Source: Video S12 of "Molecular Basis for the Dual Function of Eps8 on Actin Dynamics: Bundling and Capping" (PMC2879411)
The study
The authors examine how Eps8 binds actin filaments, using purified proteins, electron microscopy, point mutants, cultured mouse cells and C. elegans. In one cell assay they film PIP2-rich endomembrane vesicles, which can be propelled by actin, and track single vesicles by hand to measure their velocity.

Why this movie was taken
It is the GFP-only control of a set in which other cells receive GFP-tagged Eps8, normal or mutant. The cells are eps8-null mouse embryo fibroblasts (no Eps8), co-microinjected to express Myc-tagged phosphatidylinositol 4,5 kinase (PI4,5K, used to obtain the PIP2-rich vesicles), lifeact-cherry and GFP. Only lifeact-cherry is shown (red); it labels filamentous actin. The vesicle membranes and GFP are not shown. Single panel, spinning disk confocal, 100x objective. Frames were taken every 3.3 to 7.1 s (the exact interval for this movie is not given) for 5 min in total. No clock or scale bar is visible in the frames seen; many file frames are repeats.

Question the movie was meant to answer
In cells without Eps8 that express only GFP, do actin-labelled structures associated with vesicles move, and if so how and how fast?

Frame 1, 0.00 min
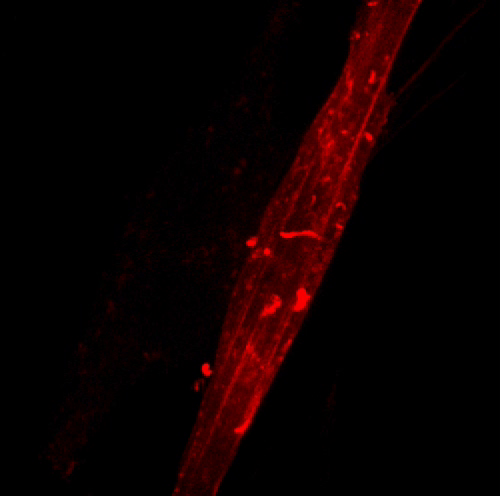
This eps8-null fibroblast is set up to turn its own membranes into actin-driven cargo. Overexpressed PI4,5K makes PIP2 on endomembrane vesicles. From other work, PIP2 helps recruit and activate N-WASP, which switches on Arp2/3 to nucleate branched actin at the vesicle surface. Filaments growing there push the vesicle forward, while older filaments left behind form a comet tail that disassembles from the rear. Capping proteins limit how long barbed ends grow; Eps8 can both cap and bundle filaments, so this GFP-only cell gives the baseline without it.

The cell already holds several kinds of F-actin. Lifeact-cherry marks thin cables along the spindle-shaped body, probably contractile stress fibres, over a diffuse background of probe and fine actin. Many dense puncta and short rods stand out, with two large clumps in the central region. One long, slightly wavy streak lies across the cell's axis, thick at one end and tapering at the other, as expected of a comet tail. Small curved arcs near one margin could be actin shells partly wrapping vesicles.

The membranes are unlabelled, so vesicle identity is inferred, and some bright spots at the cell edge may be ruffles or adhesions. Only later frames can show which structures move.

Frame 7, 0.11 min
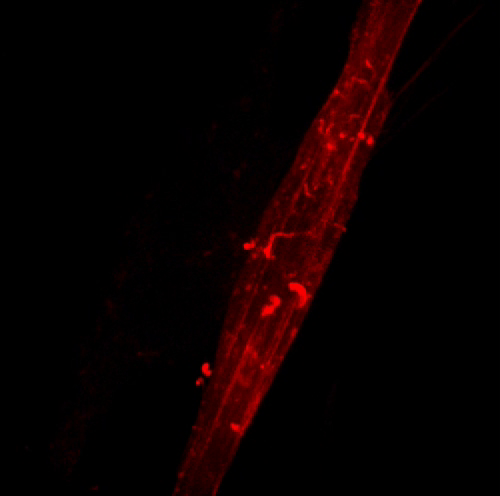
Actin assembly is driving a particle, probably a PIP2-rich vesicle, across this Eps8-free cell. The long streak now behaves as a true comet: its thick front advances toward the near margin (the side away from the brightest long cable), bends sharply and reaches a bright punctum that has stayed in place. The older stretch keeps its position and shape while its far end thins and fades. New filaments are therefore assembling at the front, probably through N-WASP and Arp2/3, while the stationary tail behind is dismantled, probably by cofilin-type severing and depolymerisation. Whether the front merges with the punctum or only overlaps it is unclear.

Other structures differ. One of the two large clumps, lying near the far margin, draws out into a curved arc, so it is an active actin structure, perhaps a comet; its neighbour changes little. Toward the lower end of the cell, a streak loses its tail while its bright tip barely moves, suggesting stalled propulsion with continuing disassembly. The long cables persist, so turnover is concentrated on the comets. Eps8 is evidently not required for this motility.

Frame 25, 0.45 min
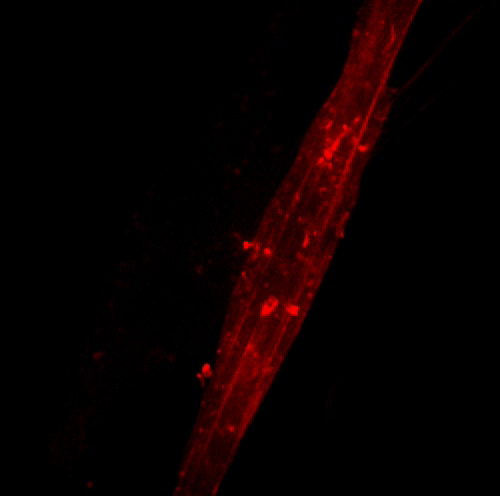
The comets keep building actin at their fronts, but they steer poorly. The long comet's actin hooks past the stationary punctum and turns back toward the cell interior, then thins and fades, leaving the punctum behind. Its old bent tail vanishes first, so filaments in these tails are short-lived. Its final fading could mean that nucleation failed or that the vesicle left the focal plane.

The arc-shaped clump is now clearly a comet. Its thick front sweeps inward from the far margin and meets its neighbour by 0.28 min. It then turns sharply away and heads back toward the margin it came from, ending as a compact mass with little tail. Uneven filament pushing around the vesicle surface probably causes such turns; contact with the neighbour may contribute, since the turn comes as they touch. That neighbour stays put and now has a dimmer centre, consistent with an actin shell around an unlabelled vesicle pushed from all sides.

In the upper cluster, a hooked structure lengthens into a streak along the cell axis, probably another comet. The long cables persist.

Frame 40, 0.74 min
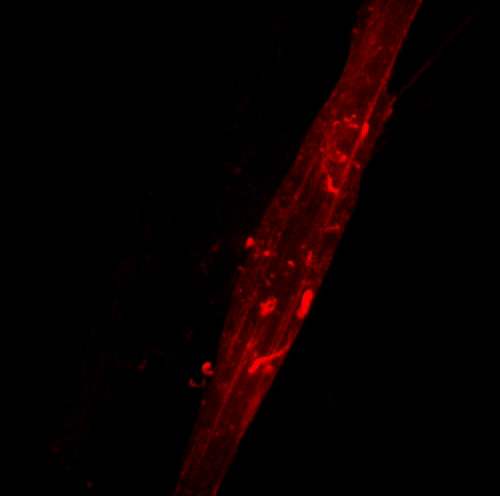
The cell now launches a new comet and accelerates others, so vesicle-associated nucleation sites switch between stalled and motile states. A thin actin strand appears beside the mobile clump at the far margin, separates as a short rod, then bends inward and reaches about 40% of the way across the cell by 0.74 min. It may be a vesicle leaving the clump, a newly activated one or one entering the focal plane. Its tail lengthens because front assembly outpaces rear disassembly, and it stays curved along the path already travelled, as expected if the tail is held by surrounding cytoplasm.

The clump itself reaches the cell edge and elongates along it, suggesting that the cortex deflects it. The shell-like neighbour stays in place.

In the upper cluster, the hook lengthens into a comet that moves out toward the cell centre, then turns sharply at its front while its tail thins. This supports the earlier reading of it as a comet. Without a scale bar, absolute speed cannot be read, but the new comet's front covers ground at about four cell widths per minute.

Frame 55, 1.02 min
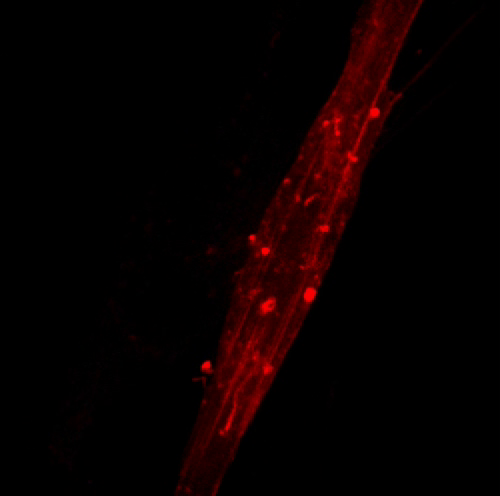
Several comets now lose their tails, while one keeps running along the cell. The comet that had come partway across the cell turns sharply and travels toward the lower end, parallel to the long cables, which may guide it or resist sideways movement. Its crosswise tail disappears first, and by the end the comet is thinner and dimmer, so disassembly is probably catching up with front assembly.

The clump at the far margin shifts slightly toward the upper end, then shortens into a round spot and stalls. Another elongated structure, beside a cable in the upper cluster, advances a little and rounds up too. Between them, a short rod lengthens toward the upper end, bends, then shrinks to a compact spot. Each probably keeps actin around a vesicle after its tail is dismantled, although a comet turning along the optical axis would look similar.

The hooked comet turns toward the far margin, spreads and fades. The shell-like structure stays put, so not every actin-coated particle moves.

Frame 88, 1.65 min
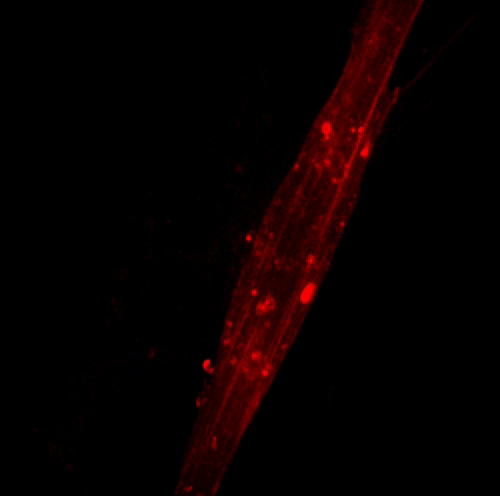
Motility continues, but more sites now lose actin than launch long tails. A short rod in the mid-cell stretches into a thin, wavy comet and runs toward the lower end, inside the long cable. By 1.44 min it has stalled as a compact spot, and then it fades. The comet already heading to the lower end continues a little, then shrinks to a faint rod, supporting disassembly overtaking front assembly.

Stalled sites can restart. The round spot beside the upper cable slides steadily toward the lower end, drawing out along the far margin with a narrow tail trailing behind it toward the upper end, then shortens again. Its smaller neighbour stretches and hooks until about 1.31 min, then is lost from view as the larger one arrives, by dispersing or by merging with it.

A bright spot near the near margin holds until 1.33 min, then breaks into dim fragments, probably because nucleation stopped, although leaving the focal plane is possible. In the upper cluster, by contrast, small puncta give way to one larger spot. The clump at the far margin lengthens again but stays parked; the shell persists.

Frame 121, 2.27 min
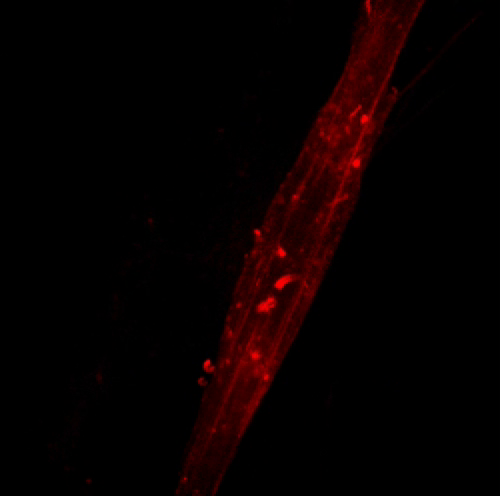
The large clump at the far margin breaks out of its stall and becomes a comet again, so the site had kept its capacity to nucleate actin. It stays parked until about 1.86 min, then its dense front slides along the edge toward the upper end, swings inward by 2.06 min and heads into the cell at nearly two cell widths per minute. A curved tail forms behind it, reaching back to the margin and fading first at that older end, while the front bends toward the shell-like structure. Filament growth has probably become stronger on one side of the vesicle, breaking the balance of forces or freeing it from the cortex.

Elsewhere, the bright upper-cluster spot hooks, splits into smaller pieces and disperses by 2.06 min. A new mid-cell spot appears at 2.16 min and brightens, through fresh nucleation or entry into focus. The round spot near the upper cable only creeps, mainly toward the lower end. Thus neighbouring sites gain and lose actin independently, without Eps8.

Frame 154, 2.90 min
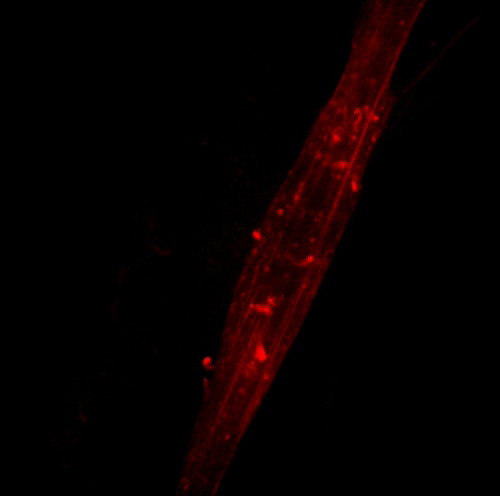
The roaming comet runs into the shell-like structure, and actin-driven motion then continues on the far side. By 2.39 min its front touches the shell, and by 2.58 min its tail has gone and the two form one compact mass. From about 2.61 min a spot emerges toward the lower end, separates by 2.73 min and moves away, joining the dim lower patch as a bright wedge by 2.90 min. The same vesicle probably slipped past, but a fragment of the shell or a newly activated vesicle would look alike. The shell is left irregular, with short projections, so it is no longer inert.

The new mid-cell spot proves motile: its dense front crosses toward the far margin at about one cell width per minute, lengthening a tail until about 2.69 min, then slows, bends and thins. Nucleation is probably falling below disassembly.

Beside the upper cable, the round spot holds until about 2.58 min, then elongates and slides toward the lower end. Above it, brighter sites give way to many small puncta and hooks, probably vesicles with short-lived, weaker nucleation. The cables persist.

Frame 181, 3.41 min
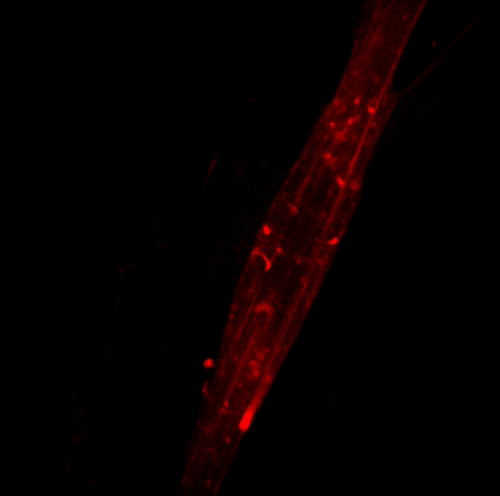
The bright comet that emerged beside the shell builds a long, dense tail and uses the cell edge as a track. Its front heads into the opposite margin by about 3.07 min, bends by 3.14 min, then runs straight along the edge toward the lower end at a fairly steady pace. The cortex or its parallel cables probably block sideways motion while filament growth keeps pushing. The tail tapers rearward, so assembly continues at the front as older actin is lost.

The shell settles into a dimming arch, suggesting that actin now covers only one side of its vesicle and disassembly is winning. This weakens the idea of pushing from all sides.

The mid-cell comet loses its tail by 3.07 min but turns toward the upper end and still reaches the opposite margin as a short rod, so it had not simply stalled. At the near margin, a new comet brightens by 3.33 min and curves inward, probably through fresh nucleation or entry into focus.

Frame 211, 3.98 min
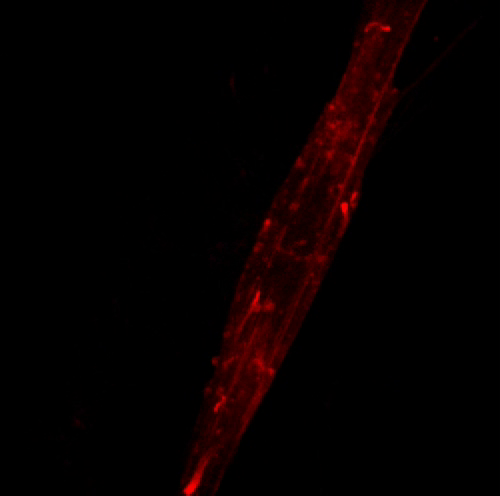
Actin assembly keeps driving the bright comet, but it leaves the edge it was tracking, so the cortex guides it without holding it. Its front bends inward by 3.52 min, comes about two-thirds of the way across the narrow lower end, then straightens along the cell axis without touching the near margin and reaches the limit of the field by 3.98 min. The tail first keeps the bend of this path, then its older stretch along the far margin thins, as expected if filaments stay put and disassemble.

The curved comet at the near margin heads toward the lower end, hooks by 3.75 min, then appears to double back, its bright tip ending beside the fading shell. Uneven pushing at the cortex could reverse it.

The short rod on the far margin slides steadily toward the upper end, regaining a tail, so tail loss did not end its propulsion. The upper cluster's bright puncta disperse. Nearer the upper tip, a thin comet grows from beside the far cable at 3.58 min, crosses to the near margin by 3.75 min and curls back inward, perhaps carrying a vesicle that left the cluster.

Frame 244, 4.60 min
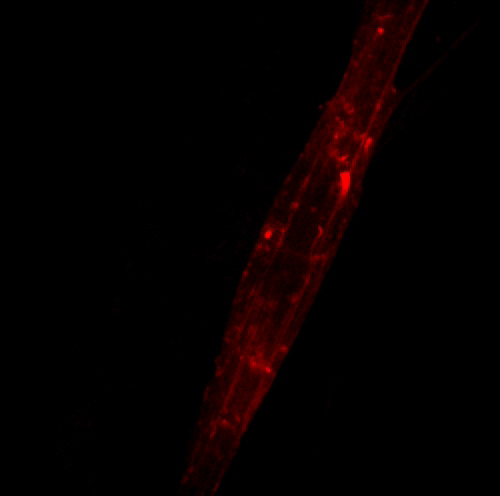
The cell's comets keep sorting into active and failing sites. The comet beside the shell really had doubled back: its front turns sharply across the cell by 4.09 min, reaches the cables along the far margin by 4.28 min, then follows them toward the upper end, probably deflected. Its crosswise tail fades behind it, and it shrinks to a thin, dim hook as disassembly wins.

The shell's remnant sends out a thin strand from 4.26 min, tipped by a spot that reaches the far cables by 4.38 min. The shell's actin then fades into the background, so this old site was still nucleating shortly before it failed.

On the far margin a small comet glides toward the upper end while a larger one advances slowly. A thin comet from mid-cell curves into the larger one by 4.38 min, and that one then thickens into a dense wedge. Two nucleating vesicles may have met, though stronger local nucleation could also explain it.

Near the upper tip, the curled comet separates into two: one runs out toward the tip, the other shrinks to a spot. The bright comet has left the field; toward the lower end two new comets run, one curling into a loop, and both fade.

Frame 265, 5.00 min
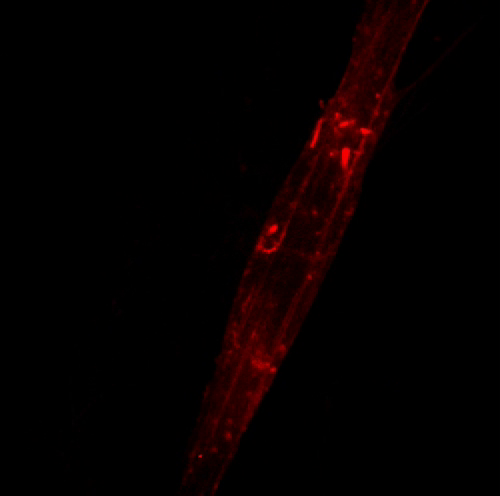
The cell is still launching comets at five minutes, so its capacity to nucleate actin on probable vesicles has not run out. The dense wedge beside the far cables advances toward the upper end with a short tail, at only about three-quarters of a cell width per minute, as expected if front assembly and rear disassembly nearly balance. The smaller comet at that margin rounds up, then hooks inward by 4.92 min.

In the upper cluster, a thin streak lengthens from 4.73 min, bends and brightens toward the near margin. By 4.94 min a bright hook lies at that margin with a strand leading back to the cluster, and by 5.00 min it is a straight rod running along the edge toward the lower end. It is probably the same comet guided by the cortex, but the step to the margin is longer than any other, so a second comet is possible.

Below it, a stalled round spot gains a second focus by 4.87 min, then a thin actin loop. This could be a comet's curled tail or a shell around a vesicle. The doubled-back hook disappears.

Without Eps8, motility is thus sustained but intermittent and poorly steered; absolute speed needs calibrated tracking.

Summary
In this Eps8-null fibroblast, PI4,5K-driven PIP2 probably recruits N-WASP and Arp2/3 to endomembrane vesicles. The actin they nucleate pushes the particles forward, while older filaments stay behind as a tail and disassemble. The movie fits this model: dense lifeact-labelled fronts advance, and their tails keep the bends of the path and fade from the rear.

The first long comet turns back and fades by 0.45 min. Another comes about 40% of the way across the cell by 0.74 min, then runs toward the lower end. From 1.02 to 1.65 min several lose their tails and stall. The clump at the far margin restarts after about 1.86 min and meets the shell-like structure by 2.39 min. From about 2.61 min a comet emerges beyond it, follows the far edge by 3.41 min, swings most of the way across the lower end and leaves the field after 3.98 min. The shell becomes an arch, sends out a thin comet at 4.26 min and is gone by 4.60 min. A dense wedge is still advancing toward the upper end at 5.00 min. Long cables persist throughout, so rapid turnover is concentrated on the comets. Whole-cell signal falls by about half, probably from bleaching, so only losses relative to the rest of the cell are read as actin loss.

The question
Yes, actin structures move without Eps8, so Eps8 is not required for this motility. Movement is intermittent and curved, with stalls, restarts, sharp turns and runs along the margin. The clearest frames are 0.11–0.45 min (first comet), 0.57–1.02 min (partly crossing comet), 1.86–2.27 min (restarting clump) and 2.90–3.98 min (edge-tracking comet).

How fast is answered only in relative terms. The file holds 89 distinct images over 5 min, or about 3.4 s apart. Using the lower body's width as a ruler, sampled moving fronts range from about 0.75 (the wedge) through 2 (edge-tracking comet) to 4 (partly crossing comet) cell widths per minute. Without a scale bar these cannot be turned into micrometres. The membranes are not shown, so association with vesicles is inferred. Comets are also present in the companion movies with wild-type Eps8 and with the double mutant, so any effect of Eps8 on speed or steering needs measured rates from many vesicles.

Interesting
1. Comets follow the cell edge or long cables (3.14–3.41 and 4.28–4.60 min), yet can leave them. Cortex and cables may deflect or guide vesicles. The tracking is clear, the cause moderately likely. Test: confine cells on micropatterned lines, or remove stress fibres with a ROCK inhibitor, and measure turning angles.

2. Stalled sites restart: the clump parks, then runs after 1.86 min. Nucleation activity may outlast propulsion, with motion returning once actin becomes asymmetric or the vesicle escapes the cortex. In purified systems, beads build an actin shell, burst out of it and then move on a comet tail (PMC2737101). The restart is clear, the mechanism a guess. Test: image PIP2, N-WASP and Arp2/3 with lifeact, and inhibit Arp2/3 during a stall.

3. The roaming comet meets the shell at 2.39 min; a comet emerges beyond it, the shell becomes an arch, and its remnant sends out a second, thin comet at 4.26 min before it fades. The first vesicle may have slipped past, or contact may have broken the shell or transferred actin or membrane. The two departures are clear; their link to the contact is low confidence, because one event may be coincidence or overlap in depth. Test: fast three-dimensional imaging with a membrane marker, comparing shell lifetimes with and without contact.

